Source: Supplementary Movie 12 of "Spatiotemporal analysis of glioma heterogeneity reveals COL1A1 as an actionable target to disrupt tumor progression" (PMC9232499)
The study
The authors examine how cells are arranged and move inside gliomas and where tumor meets normal brain, using histology, gene expression, live slices and imaging in living mice. They test what the collagen gene Col1a1 does in glioma cells.

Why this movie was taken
It is one of four (Movies 10-13) of Col1a1-knockdown tumors, for comparison with tumors without the knockdown. NPAshCOL1A1 mouse glioma cells (NRAS-G12V, shP53, shAtrx, plus shCol1a1) were implanted in the striatum of mT/mG mice; about 31 days later the brain was cut into 300 µm slices, kept alive in culture and filmed by confocal microscopy. Green: GFP in tumor cells. Red: membrane tdTomato, carried by all host cells, showing normal brain tissue. Single panel, one imaging plane. One image every 10 min for 220 cycles, about 36.5 h; no clock or scale bar is visible in the first and last frames.

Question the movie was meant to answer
How do Col1a1-knockdown glioma cells move in the slice, singly or in groups, and do they share any direction?

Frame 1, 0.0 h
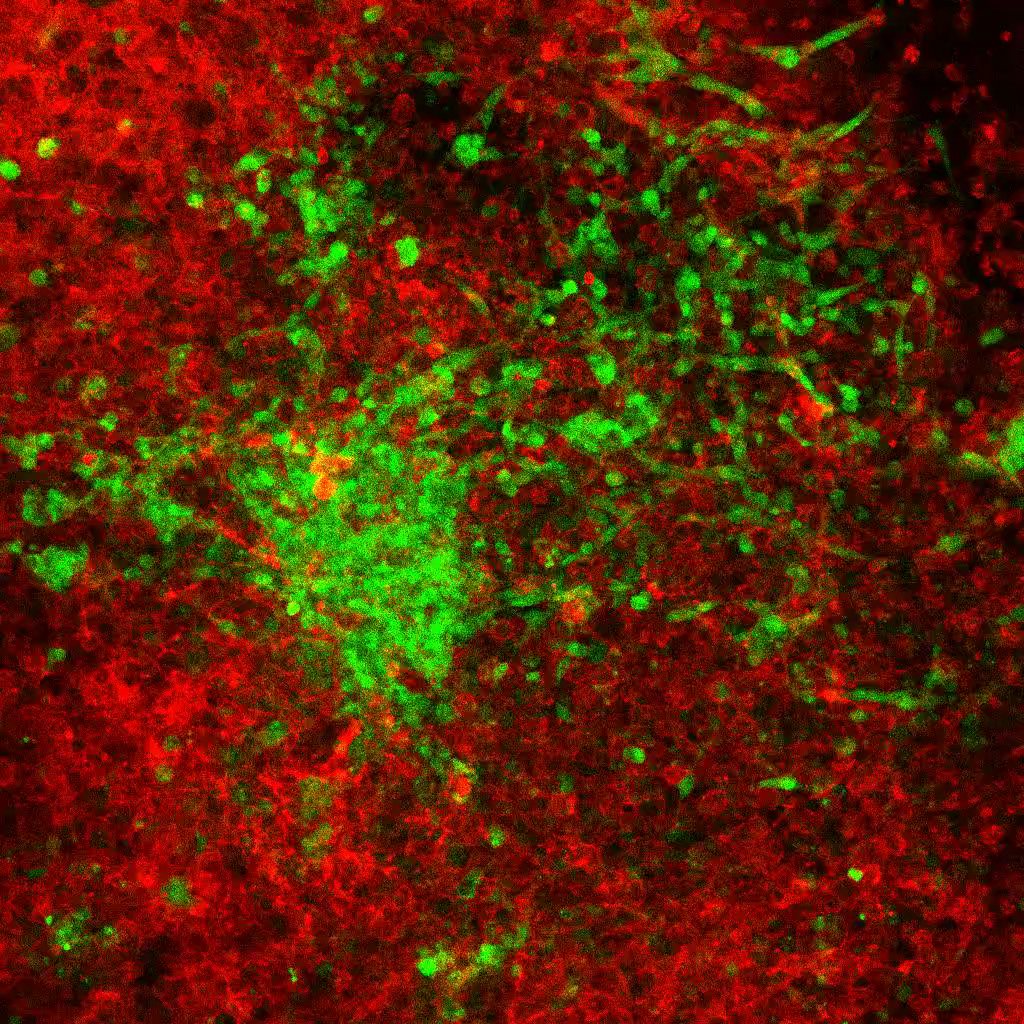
These mouse glioma cells grow inside living host brain. NRAS-G12V drives growth signalling, while loss of p53 and ATRX weakens genome surveillance and chromatin maintenance. GFP marks the tumor cells, and membrane tdTomato marks every host cell: neurons, glia, vessel and immune cells. Gliomas generally invade by pulling themselves through the narrow spaces of neuropil, or along vessels and axon tracts, by cycles of protrusion, adhesion and actomyosin contraction. Collagen I, whose α1 chain Col1a1 encodes, could add a fibrous substrate that aligns neighbouring cells; the movie asks what movement remains when tumor cells make less of it. GFP does not report how complete the knockdown is.

At the start, the tumor is already infiltrative. A dense core of crowded cells grades into loose clusters, short strings and single cells lying within tdTomato-positive tissue, so the border is ragged rather than a clean front. Many dispersed cells are rounded; others are spindle-shaped, and the longest lie end to end toward the sparse, dark area, perhaps following vessels or fibres. Their long axes point several ways, with only local alignment. Host cells persist among the tumor cells. Shape suggests which cells could be migrating, but one frame cannot show movement or shared direction.

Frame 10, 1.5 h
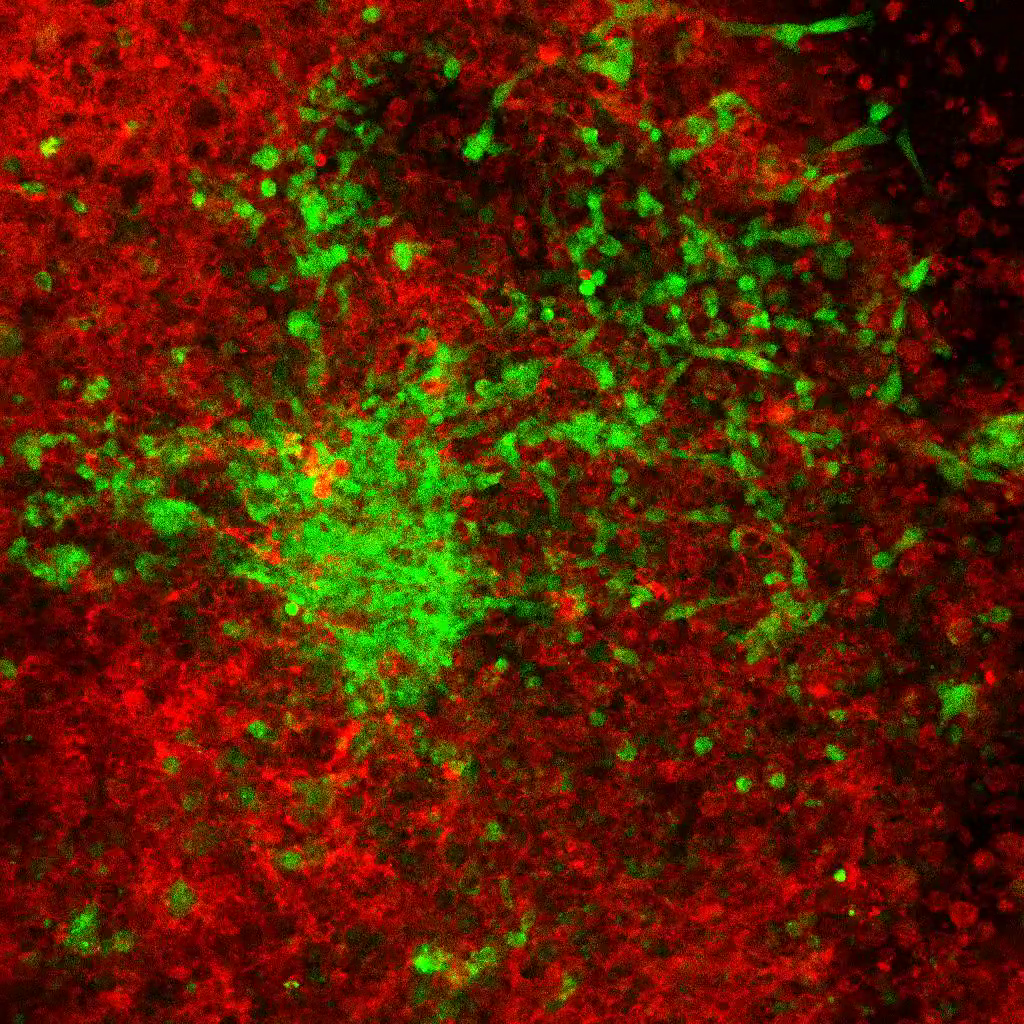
The infiltrating cells are remodelling quickly while the dense core holds its place and outline, so over 1.5 h most visible movement belongs to loosely held cells. Near the sparse area, two spindle cells touch end to end in a V. From about 0.8 h the tip of the inner spindle swells outward, and by 1.5 h a bright, compact body sits apart at the point of the V, so a further cell has emerged there, perhaps from behind or beneath the spindle. The outer spindle meanwhile draws in its long, thin process and thickens, and the contact narrows. Farther along the border, a triangular tumor cell body appears at one end of a thin process, with a rounded cell near the other end. This could be a cell body advancing along its process or two cells pulling apart; actomyosin contraction behind an anchored protrusion would probably explain either.

Nearby strings bend, break and regroup, so at least some of the earlier alignment was temporary contact rather than a fixed track. Cells shift in differing directions with no clear common stream, though some may be entering or leaving the imaging plane. Without the control movie, none of this can be credited to Col1a1 loss.

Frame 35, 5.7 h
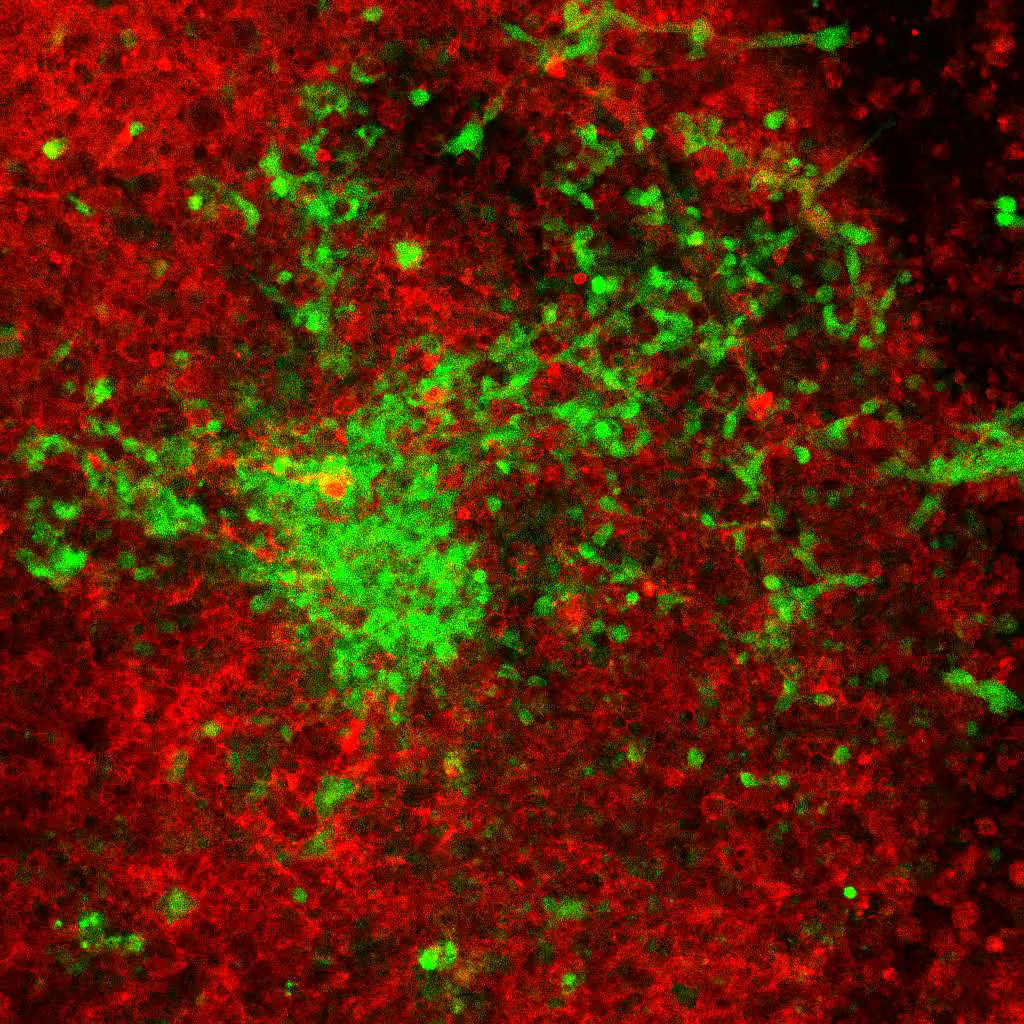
Infiltrating glioma cells are leaving the margin singly and then joining in the open. The bright body at the point of the V slides onto the outer spindle's process by 2.7 h. A rounded cell that had left the tissue farther along the border by 1.8 h crosses the gap and attaches to the same process at 2.8 h. The two, one spindle-shaped and one round, let go of the inner spindle by about 4.0 h and travel outward together, the round cell leading. They slow from about 4.8 h, and between 5.5 and 5.7 h the trailing spindle shortens abruptly, leaving two rounded cells side by side. This could be mistaken for division, but two bodies were already present and their combined GFP hardly changes. Sudden loss of rear adhesion followed by contraction is the likelier cause. The inner spindle withdraws into the tdTomato-positive tissue, leaving a process pointing outward.

At the upper edge, a spindle releases its end-to-end partner at 2.8 h, turns and leaves view by about 5.2 h. Elsewhere strings keep bending into hooks and regrouping, the core stays in place, and the mass near the opposite edge of the sparse area tapers into an aligned strand, so local grouping persists without a tissue-wide stream.

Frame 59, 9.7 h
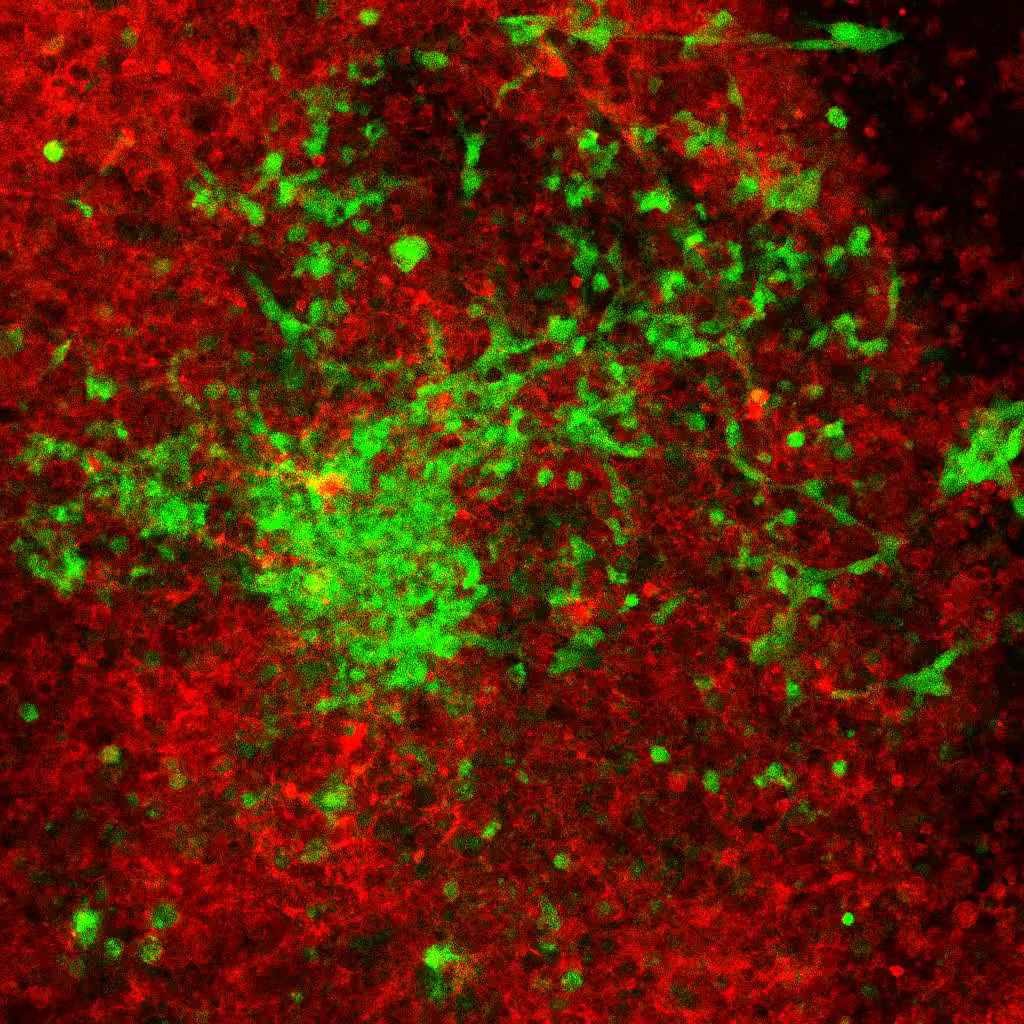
The infiltrating cells now show two kinds of group: one compacts while others line up into chains. The mass near the sparse area pulls in its tapered strand by 6.3 h, touches neighbouring spindle cells through processes, loses most of those links by about 8.3 h and tightens into a thick cluster, as if cell-cell adhesion and contractility were outweighing its hold on the tissue. Its earlier alignment was therefore transient.

Nearer the core, elongated cells form a thin curved chain from about 7.0 h that lasts and lengthens to 9.7 h, so not every string is fleeting. Cells leading off the core also line up into a more coherent band, though their travel direction is unclear.

At the upper edge, a GFP-positive process or cell comes in from beyond the field and meets the tip of the edge strand at 6.2 h, probably the spindle that left it an hour earlier. It stays joined there as an oblique, stretched body until 8.0 h, then contracts within 10 min onto the strand's tip, and the resulting two-lobed body, probably two cells, advances outward with the strand trailing. The rounded pair in the sparse area moves out of view by 6.3 h.

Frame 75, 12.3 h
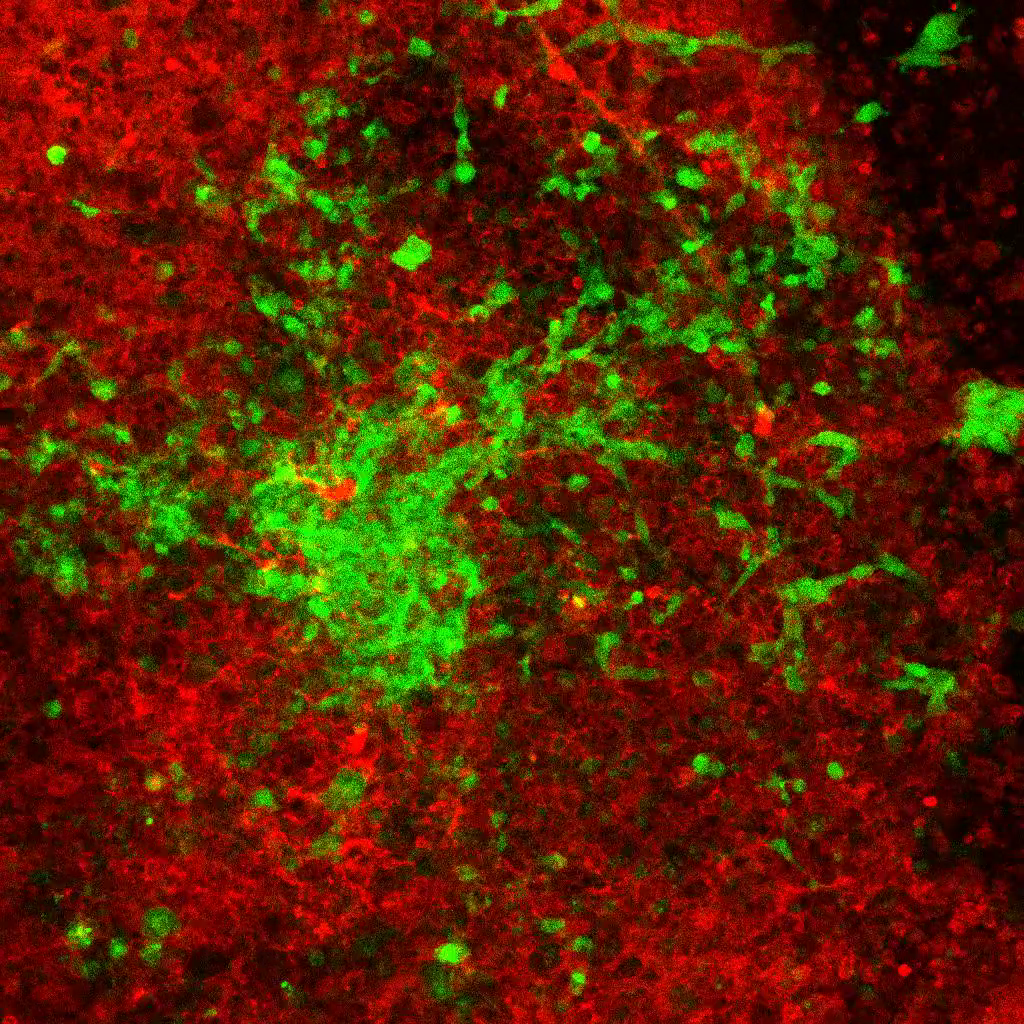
The infiltrating glioma cells are letting go of one another at the margin, and some now travel free of the tissue. The two-lobed body at the tissue edge stays joined to the strand behind it by a drawn-out process that thins to a thread by 11.0-11.3 h, while the body thickens into a triangle. The link is gone by 11.5 h, and the body is well inside the sparse area by 12.3 h. Its rear adhesion probably gave way under contraction. A rounded neighbour farther along the edge stretches into a tailed spindle and also moves outward.

The thin curved chain breaks into separate cells by about 10.5 h, so it lasted only some 3 h; the earlier note overstated its stability. Two rounded cells nearby give way to one curved, elongated shape, through contact or spreading. Groups persist elsewhere: the mass in the sparse area closes its internal gaps and compacts further, clusters behind the edge join, and the band off the core stays continuous. Among the scattered cells a straight tdTomato-positive line, perhaps a vessel or fibre bundle, begins to show from about 11 h, though a focal shift could have revealed it. Local contacts thus form and fail without a shared tissue-wide direction.

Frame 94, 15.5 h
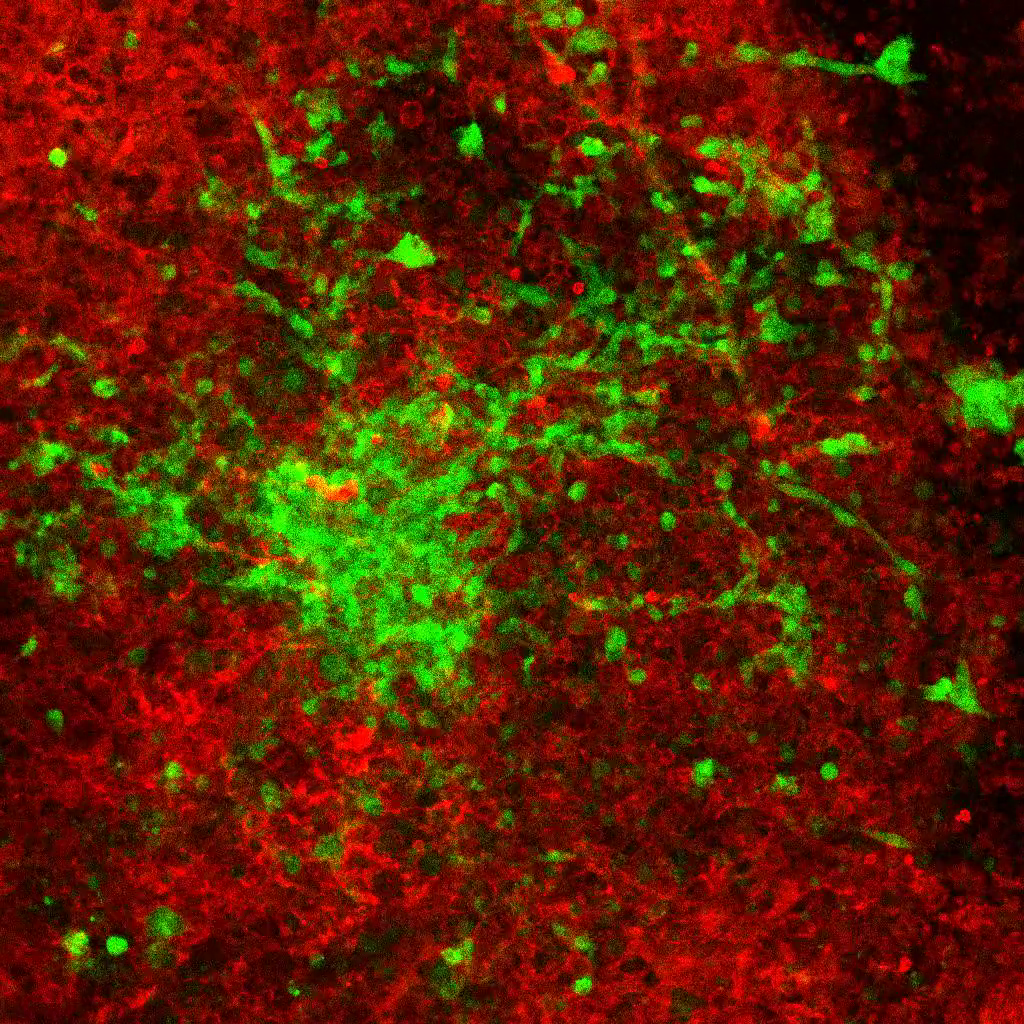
Tumor cells at the margin are rebuilding contacts, so separation turns out to be reversible. The body that had broken free stretches back toward the tissue from about 14.0 h; by 15.0 h a process joins it to the strand it left, and it has come back somewhat. Its tailed neighbour rounds, moves toward it and is no longer distinct by 14.2 h, so it may have joined; travel free of the tissue lasted only a few hours.

Nearby, a spindle cell lengthens and its fine process reaches a linear group at about 12.7 h, just as that group falls apart. The process fades by 13.3 h, spans the gap again from about 14.0 h, and by 15.5 h the cells form a long arc toward the sparse area. Other cells link into a file along the tissue border, and between the margin and the core rounded cells gather into a beaded row by 15.5 h. Protrusions probably find neighbours, and adhesion plus contraction then draws the contact taut.

The band off the core loosens into finer strings, while the core and the compact mass hold. These lines point different ways, giving local alignment without a shared stream.

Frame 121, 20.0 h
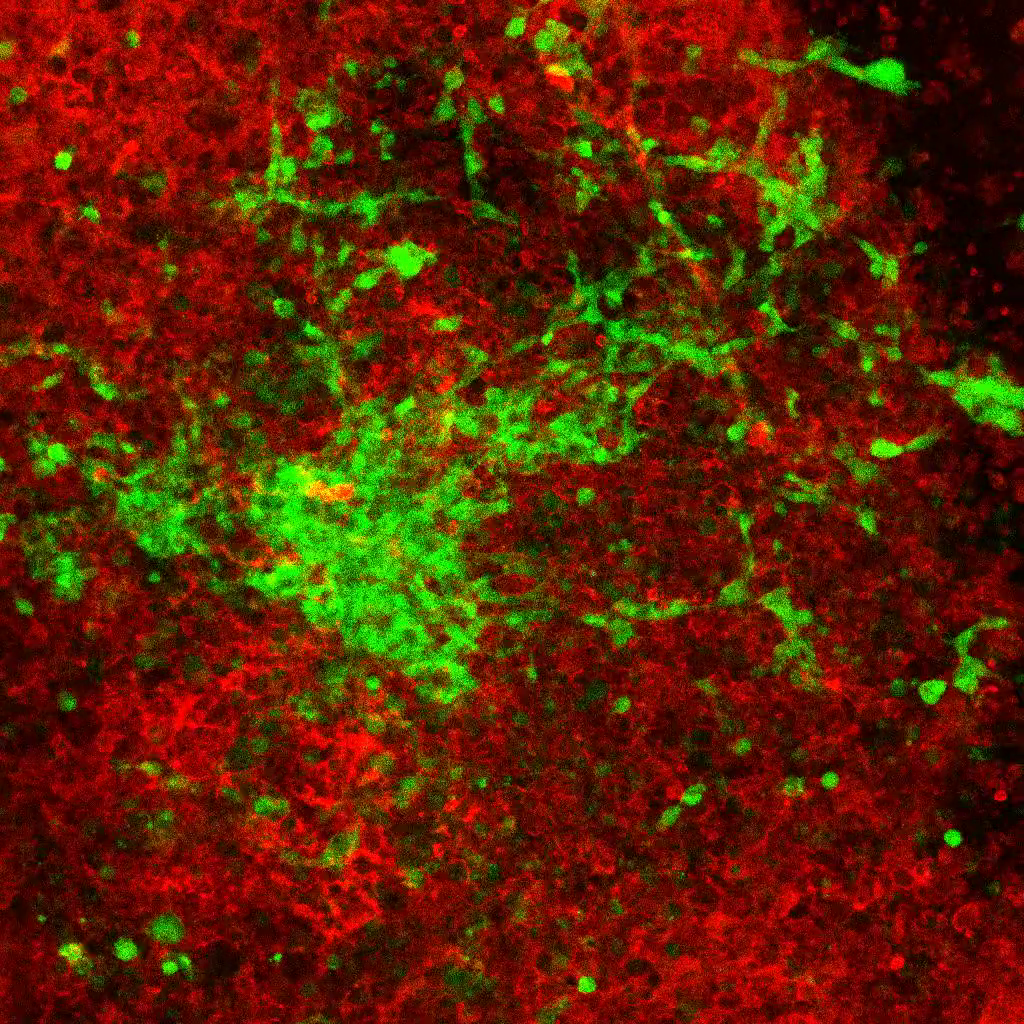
The tumor cells are consolidating beside the core while contacts at the margin still fail. In the band off the core, fine strings draw back at their outer ends and by about 18.5 h have merged into a thicker, blunt-ended, mesh-like lobe; just beyond it, the beaded row joins into a branched strand. Adhesion and contraction probably gather neighbours faster than protrusions spread them, so the loosening noted at 15.5 h was temporary. The straight tdTomato-positive line is clear by 17.7 h, with GFP-positive cells at several points along it by 20.0 h.

At the margin, the long arc reaches the cells in the sparse area by 17.7 h, then breaks by 19.3 h and its tissue-side part shortens to fragments, as expected of a contact under tension. The spindle cell at the upper edge keeps its tether, while its body elongates, then thickens into a club. A small spindle farther along leaves the edge file, crosses the sparse area and passes out of view by about 19.8 h; a small, faint rounded cell stays behind.

The compact mass extends a process back toward the tissue, so compaction is reversible too. The core holds, and these movements share no direction.

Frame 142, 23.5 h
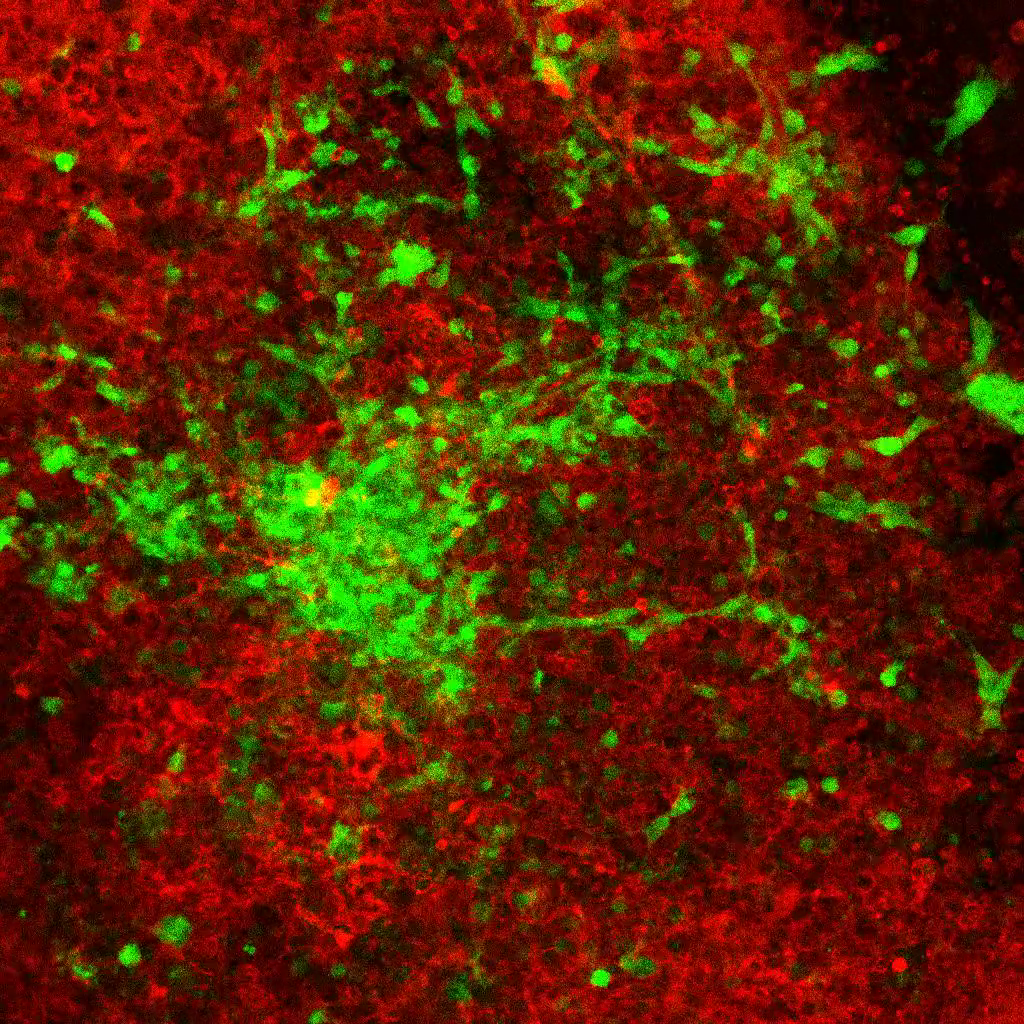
The tumor cells keep swapping contacts for free movement, and the cell at the upper edge breaks away a second time. Its tether, held by a neighbour at the tissue edge, thins to a thread and is gone by about 22.7 h; the body rounds, then stretches again with a tail and moves farther into the sparse area. Releasing the rear adhesion probably lets it repolarise.

The margin cluster behind it sends a strand to two edge cells by 20.7 h. This strand thins and fails by about 22.5 h, leaving the two cells joined to each other while the cluster draws back. The compact mass withdraws its tissue-facing process, and a neighbouring cell stretches out along the edge. A club-shaped cell nearby keeps its outward process yet barely advances, so protrusion alone does not mean migration.

Beside the core, the branched strand becomes a thin, nearly straight chain reaching the core by 22.3 h. A hidden fibre could guide it, but tdTomato is no brighter along it than beside it, so cell-to-cell contact may be enough. The blunt lobe loosens into fine, locally parallel strings, so the consolidation noted at 20.0 h was also temporary. The core holds, and alignment stays local.

